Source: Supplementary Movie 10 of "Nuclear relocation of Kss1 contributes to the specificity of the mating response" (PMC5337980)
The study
The author films living budding yeast (W303 background) carrying fluorescently tagged Kss1, treats them with mating pheromone, and measures the ratio of nuclear to cytoplasmic Kss1 signal in wild-type cells and in mutants of the signalling pathway.

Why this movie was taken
It shows one mutant, dig1∆, which lacks Dig1, a repressor of the transcription factor Ste12. α-factor (final 1 µM) is added at time 0. Three panels show the same field: left, brightfield; middle (cyan), histone Hta2-CFP, marking nuclei; right (yellow), Kss1 tagged with the YFP variant mCitrine at its own locus, displayed at intensity range 100-750. Widefield epifluorescence, 40X oil objective, 30 °C. The printed clock runs from -3 to +14 min; 18 frames, so about 1 min apart. No scale bar is seen in the frames supplied.

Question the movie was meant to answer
In cells without Dig1, how is Kss1 distributed between nucleus and cytoplasm before pheromone, and does that distribution change afterwards?

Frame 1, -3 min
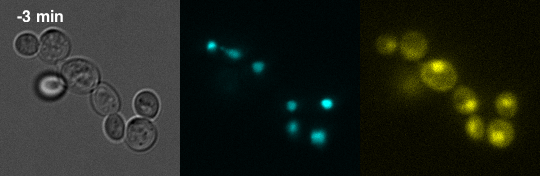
These budding yeast carry a MAP kinase cascade that turns pheromone into a mating programme. α-factor binds the receptor Ste2, freed Gβγ recruits the scaffold Ste5, and Ste11 activates Ste7, which phosphorylates the MAP kinases Fus3 and Kss1. In the nucleus, the kinases relieve repression of the transcription factor Ste12 by Dig1 and Dig2. Earlier work shows that inactive Kss1 itself binds Ste12 and helps repress it, so its nuclear pool probably depends on binding partners there, balanced against cytoplasmic ones such as Ste7. Deleting Dig1 asks whether this repressor is needed to hold Kss1 in the nucleus, and whether pheromone can still shift it.

Three minutes before α-factor, Kss1 is already enriched in most nuclei: its brightest patch coincides with the Hta2-marked chromatin in the five cells of the close-up, at roughly two to three times the cytoplasmic level. Dig1 is therefore not strictly required for enrichment, perhaps because Dig2 and Ste12 remain, though without wild type here I cannot say whether it is reduced. The uppermost mother and bud are in anaphase, their histone masses still joined by a thin bridge. The bud contains less Kss1 overall, yet its nucleus holds about twice the cytoplasmic level, like the other small cells. The mother's patch is weaker, about 1.7-fold, but lies on its chromatin. A nuclear pool thus persists during chromosome segregation.

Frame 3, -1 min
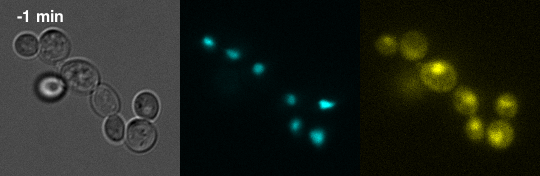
The dividing pair completes chromosome segregation: the histone bridge between mother and bud is gone by -2 min, and the two masses then move slightly further apart. Spindle elongation probably pulled the last chromatin arms through the neck, although Hta2 cannot show whether the nuclear envelope or the cells have separated. Kss1 travels with the bud's nucleus as it moves away from the neck and stays at about twice the cytoplasmic level, while the mother keeps a weaker patch on its chromatin. Neither nucleus visibly loses or regains Kss1 as segregation ends.

Elsewhere, the unstimulated distribution holds steady. In the elongated cell at the middle of the chain, the nucleus shifts away from its neighbour and partly back, and the Kss1 patch moves with it. The small cell at the far end develops a wedge-shaped nucleus, perhaps deformed by microtubule pulling or a vacuole, and its Kss1 patch flattens too. This tracking strengthens the case for a genuinely nuclear pool without Dig1, held at a stable baseline before α-factor, though exchange with the cytoplasm could still be fast.

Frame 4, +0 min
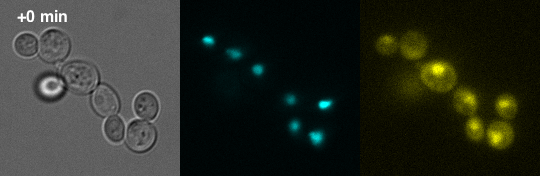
Α-Factor arrives at this time point, but Kss1 has not visibly redistributed: it remains concentrated over the Hta2-marked nuclei of the five cells lower in the chain and of the newly segregated bud, with a similar cytoplasmic pool. The frame may precede the pheromone or follow it by seconds, so it is best read as the end of the baseline. In other work on wild-type yeast, Fus3 and Kss1 become active within a few minutes of α-factor (PMC5916086); Kss1 location does not report its activity directly, so signalling could begin before any relocation.

The large central cell is probably starting a bud: a tiny nub becomes distinct at its end facing the upper mother and already contains some Kss1. That mother still carries its own full-sized bud, so the nub more likely belongs to the central cell, which would then have passed Start before pheromone could arrest it. The wedge-shaped nucleus in the small end cell is oval again, so its deformation was transient, consistent with brief pulling or with the nucleus turning in the cell. In the pair that finished segregating chromosomes, the bud's Kss1 remains about twofold nuclear and the mother's patch weaker.

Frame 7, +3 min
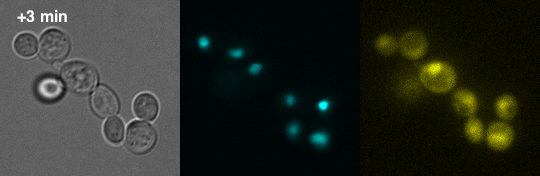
Kss1 begins to leave the nucleus of the newly divided bud within two to three minutes of α-factor. At +1 min its patch is still about twice the cytoplasmic level; by +2 to +3 min it is about 1.6 to 1.7, while its Hta2 signal stays compact and bright and its total Kss1 hardly changes. This favours release over loss of focus or degradation. Kss1 also stands out less in the elongated cell and the lower three cells. The large central cell keeps a strong nuclear patch and the mother of the pair keeps its weak one, so the response is uneven.

Hta2 dims in the elongated cell and its small neighbour as their patches fade, so focus may contribute there. In the end cell the patch weakens although the nucleus stays compact and bright. A plausible mechanism is that pheromone-driven phosphorylation by Ste7 weakens Kss1 binding to Ste12, letting it exit. That would mean residual Dig2–Ste12 complexes can anchor Kss1 without Dig1, yet still release it; neither phosphorylation nor binding is measured here. The central cell's tiny bud is enlarging beside the upper mother.

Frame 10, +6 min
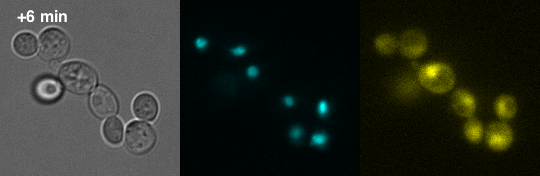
Kss1 becomes almost even in the newly divided bud by +4 min and stays so at +6 min: its nuclear excess falls further, to about 1.4 times the cytoplasm, although its chromatin remains bright. Release there is therefore sustained. The large central cell instead keeps a strong Kss1 patch over its Hta2-marked chromatin throughout. The elongated cell still has a distinct patch, and those in the lower three cells are modest but visible. The end cell's patch nearly merges with its cytoplasm at +4 min as its chromatin broadens and dims, then stands out again by +6 min, so that dip was probably focus.

Pheromone has thus not emptied most of these nuclei. Dig2–Ste12 may still retain some Kss1, or import and export may have rebalanced; these frames cannot separate the two. In the upper mother, the weak patch on the chromatin side is unchanged since before pheromone, so it is neither release nor recovery. The central cell's nucleus shifts toward its growing bud and carries its Kss1 with it; in other work, microtubules and motors bring the nucleus to the bud neck. No cell has formed a mating projection, but six minutes is early for that.

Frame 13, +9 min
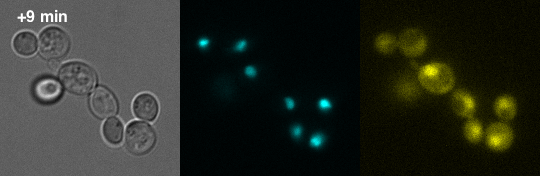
Kss1 settles into a stable, partly nuclear distribution nine minutes after α-factor, with no clear net import or export since +6 min. Kss1 patches follow the Hta2-marked nuclei as these move: in the large cell at the chain's lower end, chromatin and Kss1 both stretch at +7 min and are compact again by +9 min. The end cell's nucleus likewise turns from oval to compact, with Kss1 enrichment still modest. Microtubule forces probably drive this movement, which changes the nucleus's shape without emptying its Kss1.

The large central cell remains the most strongly enriched while its bud keeps enlarging beside the upper mother, and its nucleus has moved closer to the bud's base. It is therefore probably past Start; in other work, G1-cyclin–Cdk1 activity blocks Ste5 recruitment around that stage, so weak signalling could help preserve its nuclear Kss1, though nothing here measures signalling. The newly divided bud stays nearly even, so its earlier release persists, and the upper mother keeps only its weak chromatin-side patch. No cell has formed a mating projection.

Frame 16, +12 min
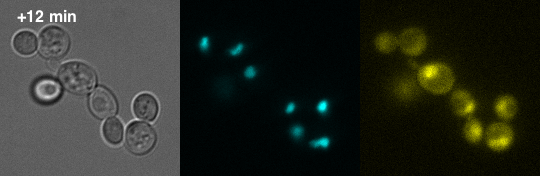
Kss1 stays partly nuclear through twelve minutes in pheromone, with no clear net import or export since +9 min. The large central cell keeps the strongest patch over its Hta2-marked chromatin. The elongated cell's patch is again as distinct as before pheromone, and its small neighbour below keeps its own. The newly divided bud remains nearly even and the upper mother weakly enriched. Without Dig1, lasting release is therefore limited in most of these cells, probably because Dig2–Ste12 or other nuclear partners still hold some Kss1.

Nuclear shape also changes. In the large cell at the lower end, the chromatin goes from compact to oval by +10 min, then extends a dimmer arm by +12 min, while Kss1 spreads into a band along the same side. The upper mother's chromatin also narrows and curves. Microtubule pulling or a vacuole pressing on the nucleus could do this; anaphase is less likely, as neither nucleus visibly enters a bud. The central cell's bud continues to enlarge and contains faint Kss1 but no visible histone, with the mother nucleus lying near its base. Pheromone has therefore not stopped budding here, and no mating projection has formed.

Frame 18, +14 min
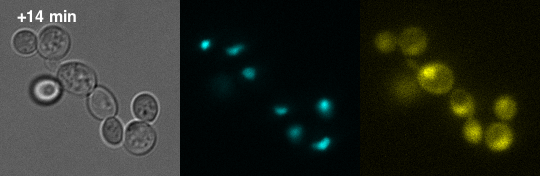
Kss1 ends the movie still partly nuclear, with no sustained import or export since +12 min. The large central cell keeps its strong patch over the Hta2-marked chromatin, and the small cell below the elongated one also stays enriched. In the end cell, Kss1 becomes almost even as its chromatin broadens and dims, so a nucleus leaving the focal plane explains this at least as well as export.

The elongated cell's nucleus slides and turns along the edge of a dim, rounded region, probably a vacuole, and Kss1 brightens along the same end. In the large lower cell, the chromatin arm shortens, so it was not the start of anaphase. Kss1 there forms a band wider than the chromatin, so some of that signal is probably crowded cytoplasm.

Without Dig1, then, Kss1 is enriched in most nuclei before pheromone and most keep much of that enrichment afterwards, probably with help from Dig2–Ste12. The clear exception is the newly divided bud, whose nuclear pool stays low although its chromatin is compact and bright. The central cell's bud is still enlarging, no mating projection has appeared by 14 min, and without wild type in this field, a reduced response cannot be judged.

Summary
In yeast, α-factor signals through Ste2, Gβγ and the Ste5 scaffold to activate the MAP kinases Fus3 and Kss1, which relieve Dig1/Dig2 repression of Ste12. Inactive Kss1 binds Ste12 in other work, so nuclear partners probably help hold it there.

Without Dig1, Kss1 was two- to threefold enriched over Hta2-marked chromatin in six of seven cells from -3 to 0 min, and about 1.7-fold in the seventh, the uppermost mother. That mother and its bud were finishing anaphase, their histone bridge gone by -2 min. After α-factor, the bud's nuclear Kss1 fell from about 2 to 1.4 times the cytoplasm by +4 min and stayed low, while its chromatin remained bright. Patches in the elongated cell and lower three cells dipped at +2 to +4 min, then mostly recovered. The central cell stayed strongly nuclear while a bud beside it enlarged. By +14 min the end cell was almost even as its nucleus blurred, and the large lower cell's patch had broadened. No mating projection formed.

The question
The movie shows clearly that Kss1 can be concentrated in the nucleus without Dig1, above a substantial cytoplasmic pool. After pheromone, the loss is small and uneven: lasting in the newly divided bud, brief or uncertain in most others, and little in the central cell. The study's wild-type movie gives a useful contrast. Measured the same way, all five wild-type cells lose nuclear Kss1, their mean ratio falling from about 4.2 at 0 min to 2.5 at +4 min and remaining below 3; dig1∆ cells go from about 2.6 to 2.2, then 2.3 to 2.4. Dig1 therefore probably contributes to the resting nuclear pool and so to the part that pheromone releases. Its partial role fits Fus3, whose pheromone-induced nuclear accumulation is reduced without Dig1 or Dig2 (PMC2219999). The limits are one field per strain, nuclei moving through focus, and Kss1 signal about twice as bright in dig1∆ once display range is allowed for. If that means more Kss1, it could also saturate nuclear binding sites and lower the ratio.

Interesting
1. A nub is distinct beside the central cell by 0 min, enlarges through +14 min and contains faint Kss1, while that cell's nucleus moves toward it. Passage through Start may blunt signalling and preserve nuclear Kss1; however, two budded wild-type cells in the comparison movie did lose nuclear Kss1, so budding alone is a weak explanation. High confidence in growth, moderate in ownership, low in cause. Test: a bud-neck marker with Whi5 and a MAPK activity reporter.

2. The newly divided bud shows the clearest release, whereas its mother keeps a weak patch throughout. A pair that had just segregated its chromosomes in the wild-type movie also starts with nuclear Kss1 and loses it, so late mitosis does not itself exclude Kss1. Pheromone is the likely trigger, but entry into G1 could contribute. Moderate confidence in the loss, low in the cause. Test: follow unstimulated dig1∆ divisions with confocal stacks.

3. Several nuclei move or change shape within minutes, and Kss1 often follows. Microtubules or vacuoles may be responsible. High confidence in the motion, low in its cause. Test: tubulin and vacuole markers, with nocodazole.

